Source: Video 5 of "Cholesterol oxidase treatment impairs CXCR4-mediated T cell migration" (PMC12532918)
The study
The authors lower membrane cholesterol in Jurkat T cells with ChOx and test the chemokine receptor CXCR4, including its organisation and movement at the membrane, with and without its ligand CXCL12.

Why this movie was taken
It is one of a set of single-particle tracking movies comparing untreated and ChOx-treated cells, on fibronectin alone or fibronectin plus CXCL12. A live Jurkat cell lacking endogenous CXCR4 and transfected with CXCR4-AcGFP (green) is filmed by TIRF, which lights only about 90 nm above the coverslip. Each spot is a receptor particle; brightness is used to estimate how many receptors it holds. Probably ChOx-treated (25 U/mL, 2 h) on fibronectin without CXCL12; if Video 6, with CXCL12. The condition is not certain. Single panel, 500 frames at 10 frames/s (about 50 s), 37 °C. No scale bar is given.

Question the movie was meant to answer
How are CXCR4 particles distributed at the membrane, how bright are they, and how do they move in this condition?

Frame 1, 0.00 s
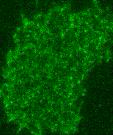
A Jurkat T cell has spread on fibronectin, presumably gripping it through its integrins, and we see the membrane it presses against the glass. The labelled component is CXCR4-AcGFP, a seven-transmembrane receptor that lets T cells sense CXCL12 and migrate toward it. From other work, resting CXCR4 moves laterally, mostly as monomers, dimers and small groups; CXCL12 drives it into larger, slower nanoclusters, with the actin cortex and membrane lipids helping to set their size and movement. Cholesterol oxidase converts membrane cholesterol to cholestenone, so the experiment asks whether the receptor needs cholesterol to organise and respond. This cell is probably treated and without ligand, but that is not certain.

At the start, CXCR4 is spread across the whole contact area as many small spots over a diffuse signal, probably from receptors too crowded to resolve, and has not gathered into one dominant cap. The receptor signal is patchy, with stronger areas near the irregular margin and in short protrusions. These may be receptor-rich, but folded membrane or tighter contact with the glass would also brighten them, so brightness there does not by itself mean oligomers. Whether the particles diffuse, are confined or stay still cannot be judged from one frame.

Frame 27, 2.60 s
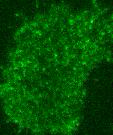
CXCR4 is probably being rearranged within a nearly stationary piece of membrane. The cell keeps its grip, with the concave edge and the thin protrusions holding their places, while the fine receptor pattern changes in under half a second and few spots can be matched from one moment to the next. Lateral diffusion would contribute: in untreated Jurkat cells, mobile CXCR4 has a median diffusion coefficient near 0.017 square micrometres per second [PMC9315926], enough to shift a particle by about 0.16 micrometres in 0.4 s, over half the width of a diffraction-limited spot. Photon noise, AcGFP blinking and small changes in membrane height would also reshuffle spots, so a rate needs tracked particles.

The margin is steadier than the interior. The left protrusion stays receptor-bright, a compact spot sits on the concave edge from the start, and the lower margin beside that edge brightens after the first second. Membrane held or drawn closer to the glass would do this, although receptor enrichment is possible. Brighter spots appear briefly at several moments, but no large, lasting cluster builds up, which is compatible with no ligand.

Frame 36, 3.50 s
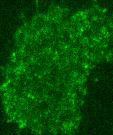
Most CXCR4 still rearranges too quickly to follow, but some receptor signal now holds its place, suggesting that mobility is not uniform across this membrane. In the lobe above the concave edge, a bright feature stays at nearly the same site from about 2.9 to 3.5 s, elongated at first and more compact by 3.4 s. It could be a slow or confined receptor group, perhaps held by actin-cortex fences or parked in an endocytic pit. Different receptors visiting the same spot, or a small fold of membrane close to the glass, would look alike, so its brightness cannot yet be read as a receptor count.

The patch at the lower margin beside the concave edge also persists, and the left protrusion stays receptor-bright over several frames. The footprint barely changes, so whole-cell movement does not explain the turnover.

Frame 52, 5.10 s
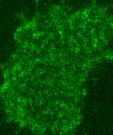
CXCR4 keeps redistributing across a contact area that hardly changes in size, and the clearest change is at the upper-left edge. Receptor signal outlines the rounded margin there as a flickering band, first along its left side at 4.4 to 4.8 s and then over its top at about 5.0 s. Receptors would probably not diffuse into a band that long in a few tenths of a second, so the likelier cause is a fold or ruffle of membrane moving closer to the glass, where the same receptors fluoresce more strongly. The thin receptor-bearing process that points outward from this corner is also gaining signal from about 4 s, so edge actin may be extending membrane here.

A receptor-bright strip also persists from about 4.6 to 5.1 s along the lower edge of the lobe, above the concave margin. The bright feature noted inside that lobe dims at 3.7 s, is back at nearly the same site at 4.0 to 4.2 s and is lost by 4.4 s. A site that briefly slows receptors, or a fold touching the glass, fits this better than one stable group. No large cluster accumulates.

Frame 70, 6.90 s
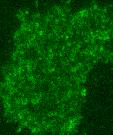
The cell keeps its fibronectin contact while CXCR4 continues to remix within it, and the upper-left corner is changing shape. The thin process there forks at about 5.2 to 5.6 s, and receptor signal in the corner has risen by about half since 4 s. Membrane bearing CXCR4 is probably being pushed out over the glass by actin, or an existing branch is settling onto it. The receptor band on the rounded margin below fades by about 5.8 s, and the strip along the lobe's lower edge weakens at about 5.6 s. Such brief changes fit membrane moving relative to the glass better than stable receptor assemblies, though noise may contribute.

Other sites last longer. The patch at the lower margin beside the concave edge is clear from 5.7 to 6.9 s. A compact spot has sat on the concave edge since the start and is brightening, to about twice the cell interior by 6.5 to 6.9 s. It may be a small adherent membrane tip or a slow receptor group; its edge position favours the tip, but its brightness cannot settle this. Inside the lobe, a diffuse patch is present from 6.6 s, too briefly to call clustering.

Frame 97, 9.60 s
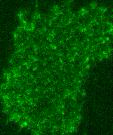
The upper-left corner is now the cell's most active edge: membrane carrying CXCR4 is extending there while the rest of the grip holds. The forked process gains a second link to the cell body, so that by about 7 to 9 s receptor signal forms an arch around a dark gap, and by 9.6 s the corner is about twice as bright as it was at 4 s. Actin-driven protrusion over the glass would explain this, although membrane already present could be descending onto it. It is not receptor clustering, because the signal spreads over new ground rather than condensing.

The spot on the concave edge stays at the same site throughout, peaking at about twice the interior at 8.0 to 8.9 s and dimmer by 9 s. A freely diffusing particle would not stay there, so this strengthens the case for a small adherent membrane tip, although a trapped receptor group is possible. On the edge of the left bulge, receptor signal is also about twice the interior. Inside the lobe, compact particles such as that at 8.2 s are quickly lost, and no lasting interior cluster builds up.

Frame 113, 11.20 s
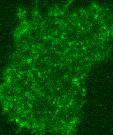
CXCR4 continues to remix in the interior, while the upper-left corner keeps the membrane it has gained. The receptor-bearing arch around a dark gap is present throughout and still brightens slightly, so it is a standing protrusion rather than a passing fold. The rounded shoulder below it is also beginning to edge outward. One receptor cluster would not take this shape, whereas a sheet spreading between two adherent processes could.

A second thin, oblique process on the upper edge carries CXCR4 as it has from the start. It is probably a filopodium or retraction fibre, with no evident growth.

On the left edge of the cell, a compact CXCR4 spot stays in one place from 9.9 to 11.1 s within signal about twice as bright as the interior. It may be a slow receptor group or a small fixed contact with the glass. A second spot, inside the left side, lasts only from about 10.8 s to 11.2 s. The bright spot just inside the concave edge can be followed only from 10.9 s. The receptor-rich lower margin persists.

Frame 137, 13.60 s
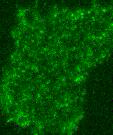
CXCR4 keeps remixing, but one site just inside the concave edge now stands out against that turnover. The receptor spot that was bright at 11.2 s weakens, recurs near the same place at 12.0 and 12.8 s, is hardly distinct at 13.2 s, and is bright again from 13.4 s. Repeated return suggests a local structure, such as a membrane fold touching the glass or a cortical corral that slows receptors, rather than one stable oligomer. Its brightness still cannot be read as a receptor count.

The compact spot inside the left side of the cell is lost by 11.6 s, weakening the case for a slow receptor group there. The upper-left arch holds its brightness and place, while the dark gap it encloses is slowly gaining signal, so membrane may be closing over it. The lower margin beside the concave edge dims around 12 to 13 s, so its contact also varies.

At the lower-left margin, receptor signal forms a strip at 13.2 s and an irregular loop at 13.6 s, probably a ruffle.

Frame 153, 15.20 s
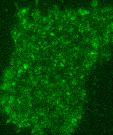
CXCR4 keeps remixing within a held footprint, and receptor signal now recurs along the left side of the cell. Where the left bulge meets the cell body, a compact receptor spot is visible at 14.1 s, is diffuse at 14.4 s, and returns near the same place from 14.7 to 15.2 s. A broader patch on the bulge's upper shoulder is also present from 14.7 s. The spot could be a slow or corralled receptor group, and the patch more probably membrane pressed closer to the glass; neither gives a receptor count.

The site inside the concave edge loses its bright spot by 13.9 s and does not regain it, so it no longer stands out as I said. The lower-left loop also breaks up by 13.9 s, as expected of a transient ruffle.

At 15.2 s a receptor-rich arc lies inside the lobe, with a dimmer rim outside it. The rim may be lifting from the glass, but one frame cannot show this. The condition remains unidentified.

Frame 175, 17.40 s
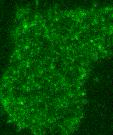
CXCR4 keeps remixing within a steady grip on the glass, but the junction of the left bulge and the cell body stands out again. The receptor spot there breaks up by 15.6 s, returns at essentially the same place at 16.7 s, and is lost by 17.4 s. Repeated return fits a local structure, such as a small membrane fold or a cortical corral, better than one stable oligomer, although chance visits by different receptors remain possible.

Inside the lobe, the receptor-rich arc persists as a patch until at least 16.4 s, about half again as bright as the cell interior, while the rim outside it stays dim until about 16.5 s. The rim probably lifted from the glass for over a second while membrane inside it stayed close. Along the lobe's lower edge, a beaded receptor strip appears at 17.0 s, where one formed near 5 s, and fades by 17.4 s, probably another brief ruffle.

At the upper left, the gap inside the arch goes on filling with receptor signal and the shoulder below keeps moving outward, as a spreading sheet of membrane would. At 17.4 s a curved receptor strand crosses the region, too new to interpret. No large interior cluster builds up.

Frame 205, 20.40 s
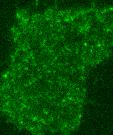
A lasting receptor-bright structure now forms just inside the upper margin. Between about 17.6 and 18.4 s the signal there nearly doubles, and it stays high through 20.4 s, drawn out at a steep angle to the edge. So abrupt a rise is probably too fast for receptors to gather by diffusion. A membrane ridge or fold settling against the glass would explain it, although local receptor enrichment cannot be excluded.

The upper-left corner completes its spread. The dark gap inside the arch is almost as bright as the cell interior by 20 s, and the shoulder below has moved outward since about 8 s by some 7% of the cell's width. The corner's texture changes, but its signal holds, so this is membrane that keeps its contact. The curved strand seen at 17.4 s is gone by 17.9 s, too brief for a stable receptor assembly.

On the left bulge's upper shoulder, a receptor spot can be followed from 19.1 to 20.2 s, brightest near 19.5 s; it could be a slow receptor group or a small membrane contact. Two compact particles in the lobe at 20.4 s were already there at 20.0 s, near the same places. Elsewhere CXCR4 keeps remixing.

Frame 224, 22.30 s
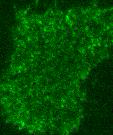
CXCR4 still remixes across a firmly held footprint, but several receptor-rich sites outlast that turnover. The elongated structure near the upper margin is held at the same place, about twice as bright as the cell interior and sharply outlined at 22.3 s, which supports a standing membrane ridge or fold rather than a chance meeting of particles. In the lower cell body, a small group of spots inside the margin recurs at nearly the same place from 21.0 to 22.3 s, changing between compact and diffuse. Receptors may be slowed there by an actin-cortex corral or an endocytic pit, though a membrane fold close to the glass would look similar. The lower-left margin is also brightening, which suggests closer membrane contact.

At the concave edge, receptor signal appears as a strip at 22.0 s and a rounded, diffuse patch at 22.3 s. This probably reflects a small membrane bulge pressing closer, because its broad shape does not resemble one receptor particle. The left-shoulder spot fades gradually and is lost by about 22 s, so it was not a long-lived assembly. Below the upper-left tip, signal starts to thin, so a notch may be opening there.

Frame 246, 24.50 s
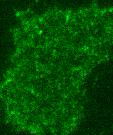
CXCR4 keeps remixing within a held grip, while the elongated receptor feature near the upper margin persists as a fixed structure. Its brightness fluctuates, but it stays about twice as bright as the cell interior, dimmer at 23.4 s and sharpest at 24.6 s. Its constant place and shape, drawn out roughly at right angles to the edge, suggest an actin-supported membrane ridge whose contact varies rather than a round receptor cluster.

The upper-left corner also keeps a receptor-bright point from 22.7 s, sharpest at 24.5 s, while signal just below it falls to about half of what it was at 19 s. The membrane there may be lifting or drawing in, leaving an adherent tip.

The spots in the lower cell body last only until about 23.0 s, which weakens the case for a lasting corral. The rounded patch on the concave edge fades by 23.0 s, and signal returns nearby from 23.6 s. A very faint thin line reaches outward from the lower concave edge, perhaps a fibre mostly too far from the glass to see. Two compact particles in the upper-left interior are too new to interpret.

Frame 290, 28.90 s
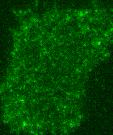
The cell's free edges are active while interior CXCR4 keeps remixing. A thin receptor-bearing process projects from the lower concave edge from about 25.2 to 27.5 s and is gone by 27.8 s. It is probably a filopodium or retraction fibre that came close to the glass and then lifted or withdrew. At the outer end of the lobe, receptor signal halves between about 26.6 and 27.6 s and stays low, leaving a dark indentation. Membrane there has probably peeled off the glass or drawn in, because receptors would not clear so large an area by diffusion in a second.

The two compact particles in the upper-left interior are lost by 25.2 s, and an irregular bright group nearby at 26.0 s is gone by 26.7 s. Neither behaves like a lasting cluster. The ridge near the upper margin stays about twice as bright as the interior.

The lower-left margin strengthens to over twice the interior by 28.5 s. The left margin has brightened since about 24 s, with one spot held from 27.2 to 28.7 s before fading. These edges probably hold membrane closer to the glass. The upper-left tip keeps its signal, though it looks beaded at 28.9 s.

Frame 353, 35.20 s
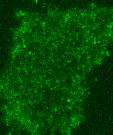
The cell pushes membrane out from its concave edge while CXCR4 keeps remixing inside. From about 31.5 s a rounded, dimmer bulge carrying receptors projects beyond the lower concave edge by roughly 5% of the cell's width, and it is still there at 35.2 s. Its signal, about half that of the interior, suggests a small protrusion lying partly off the glass. A bleb or an actin-driven lobe would both fit. The indentation at the outer end of the lobe stays dark, so contact there has been lost for several seconds, not for a moment.

On the lobe's lower edge, a compact receptor spot stays in one place from 31.0 to 32.5 s, and a rounded patch is present nearby at 34.2 s. A small adherent tip would explain the spot, though a confined receptor group is possible. The bright interior particle at 28.9 s lasts only a couple of frames, and no lasting cluster forms there.

The left margin brightens to about twice the interior by 35.2 s, probably membrane held close to the glass by edge actin. The upper-left tip dims near 30 s and then strengthens to nearly twice the interior by 34 to 35 s, so its contact fluctuates. The ridge near the upper margin persists.

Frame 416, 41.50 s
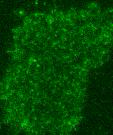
Several edges change contact with the glass while CXCR4 keeps remixing inside. The bulge on the lower concave edge disappears within about half a second at 39.0 s, leaving a smoother margin. Such a sudden loss fits a protrusion retracting or lifting away, not receptors diffusing out. At the outer end of the lobe, signal returns in part from about 37 s, so the membrane is probably settling again.

Along the upper margin, just right of the upper-left tip, receptor signal condenses into a thin strand lying parallel to the edge. It is faint at first, gains signal from about 39.5 s and reaches nearly twice the interior by 41 s. A membrane fold or taut fibre settling onto the glass would explain it. The thin upper protrusion beside it also brightens sharply from 40.5 s. The upper-left tip stays in place throughout; the membrane joining it to the cell body dims at 41.5 s but remains visible.

The left-margin patch fades after about 36.5 s and is only weakly bright by 41.5 s. On the lobe's lower edge, a compact receptor spot holds its place from 39.1 to 40.7 s. Several receptor spots in the left interior at 41.5 s can be followed only from 41.3 s, too new to call nanoclusters.

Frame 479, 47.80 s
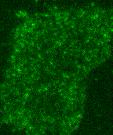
The lower cell body is losing contact signal while the upper-left edge gains it. From about 42 to 45.5 s the centre of the lower body dims by about a quarter relative to the upper interior and then stays dim, with brighter membrane between it and the free edges. The membrane there has probably arched slightly away from the glass. Receptors leaving by diffusion or endocytosis would be less likely to clear so broad an area in three seconds.

Over the same period the upper-left shoulder strengthens, from about 1.5 to 1.8 times the interior, as a patchy and sometimes beaded strip. Edge membrane held closer to the glass by actin would explain this, although local receptor enrichment is possible. From about 43 s a faint, thin receptor-bearing process also reaches outward from the left margin.

The upper-left tip keeps its place, with a dark notch between it and the shoulder, and its link to the cell body recovers after a dip at 41.5 to 43 s. The bright strand along the upper margin and the ridge to its right both persist, while the thin upper protrusion returns to its usual level by 42.5 s. The spots grouped in the left interior are largely lost by 42.6 s, so they were not a lasting cluster.

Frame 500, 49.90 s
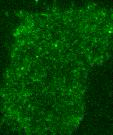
CXCR4 ends the recording with its interior as it began, spread as many small, quickly changing particles over a membrane that keeps its grip on fibronectin. The steadiest signals are again at edges: the upper-left shoulder stays receptor-rich from 48.2 to 49.9 s while its texture changes, the lower margin beside the concave edge remains bright, and the strand and ridge on the upper margin are still in place. Membrane held close to the glass by edge actin probably explains these, although locally slowed receptors are possible. The tip beyond the shoulder dims from 48.5 s, as its contact has done before, and the outer end of the lobe regains signal.

The centre of the lower cell body stays dim through 49.9 s, which supports slight arching there. Compact particles at 49.2 and 49.6 s, and those in the interior at 49.9 s, cannot be securely linked.

Over 50 s no large, lasting cluster has accumulated in the interior. Resting CXCR4 without ligand would look like this; from other work, CXCL12 drives it into large, mostly immobile nanoclusters [PMC11383527]. The movie alone cannot show an effect of cholesterol, and particle size and mobility need calibrated brightness and secure tracks.

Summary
CXCR4 is a chemokine receptor that diffuses in the T-cell membrane, while integrins presumably hold the spread cell on fibronectin and cortical actin shapes its edge. From other work, CXCL12 drives CXCR4 into larger, mostly immobile nanoclusters [PMC11383527], and cholesterol alters how CXCR4 pairs in simulations [PMC5094716]. Over 50 s this Jurkat cell kept its contact area to within about 4%, while the fine CXCR4 pattern changed within tenths of a second, probably through diffusion, noise and AcGFP blinking. Edges changed more slowly: the upper-left corner spread over the glass from 4 to 20 s, a thin process showed on the concave edge (25.2 to 27.5 s), the lobe's outer end lost contact near 27 s and partly regained it from 37 s, and a bulge stood on the concave edge from about 31.5 to 39 s. Receptor-bright structures lasted on the upper margin (a ridge from 18 s, a strand from about 40 s). Membrane moving relative to the glass probably explains most of these. Interior groups dispersed within seconds, and no large interior cluster lasted.

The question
The movie answers this partly. CXCR4 is spread over the whole contact area as many small spots over diffuse signal, with patchy, often brighter margins (0.00, 17.4, 49.9 s). Brightness is uneven, but without single-AcGFP calibration I cannot give receptor numbers. Receptors look mobile: about a third of bright spots have a partner within a spot's width 0.1 s later, against a tenth by chance, and few last 0.5 s. The untreated movie without ligand is nearly the same (34%, 13% by chance), whereas the two CXCL12 movies keep bright clusters and match about 70%. With the file order, this makes the likely condition ChOx without CXCL12 (Video 5). One cell per condition shows no obvious ChOx effect at rest, but cannot exclude one. Diffusion rates and immobile fractions remain unknown, because particles are too crowded to link securely and no scale is given.

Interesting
1. The upper-left corner builds a protrusion. A thin process forks at about 5.2 s, becomes an arch around a dark gap by 7 to 9 s, and the gap fills by about 20 s. Actin-driven spreading between adherent processes is likely, but membrane settling onto the glass could look alike. Confidence is high for the sequence, moderate for the cause. F-actin and membrane labels would separate them.

2. A CXCR4-bright ridge near the upper margin nearly doubles its signal in under a second at about 18 s, then lasts to the end (32 s). A membrane fold held by actin is likelier than a receptor cluster, because of its abrupt onset and elongated shape. I am confident of its persistence, less of its nature. A membrane dye would help: if both signals rise together, height explains it.

3. Background-corrected signal falls by about 18% over the movie. The untreated cell loses about 19%, so photobleaching is the likely cause rather than ChOx-driven receptor loss. Confidence is moderate. Fixed-cell bleaching controls would test it. The lower body's extra dimming after 42 s needs another cause, probably lifted membrane.

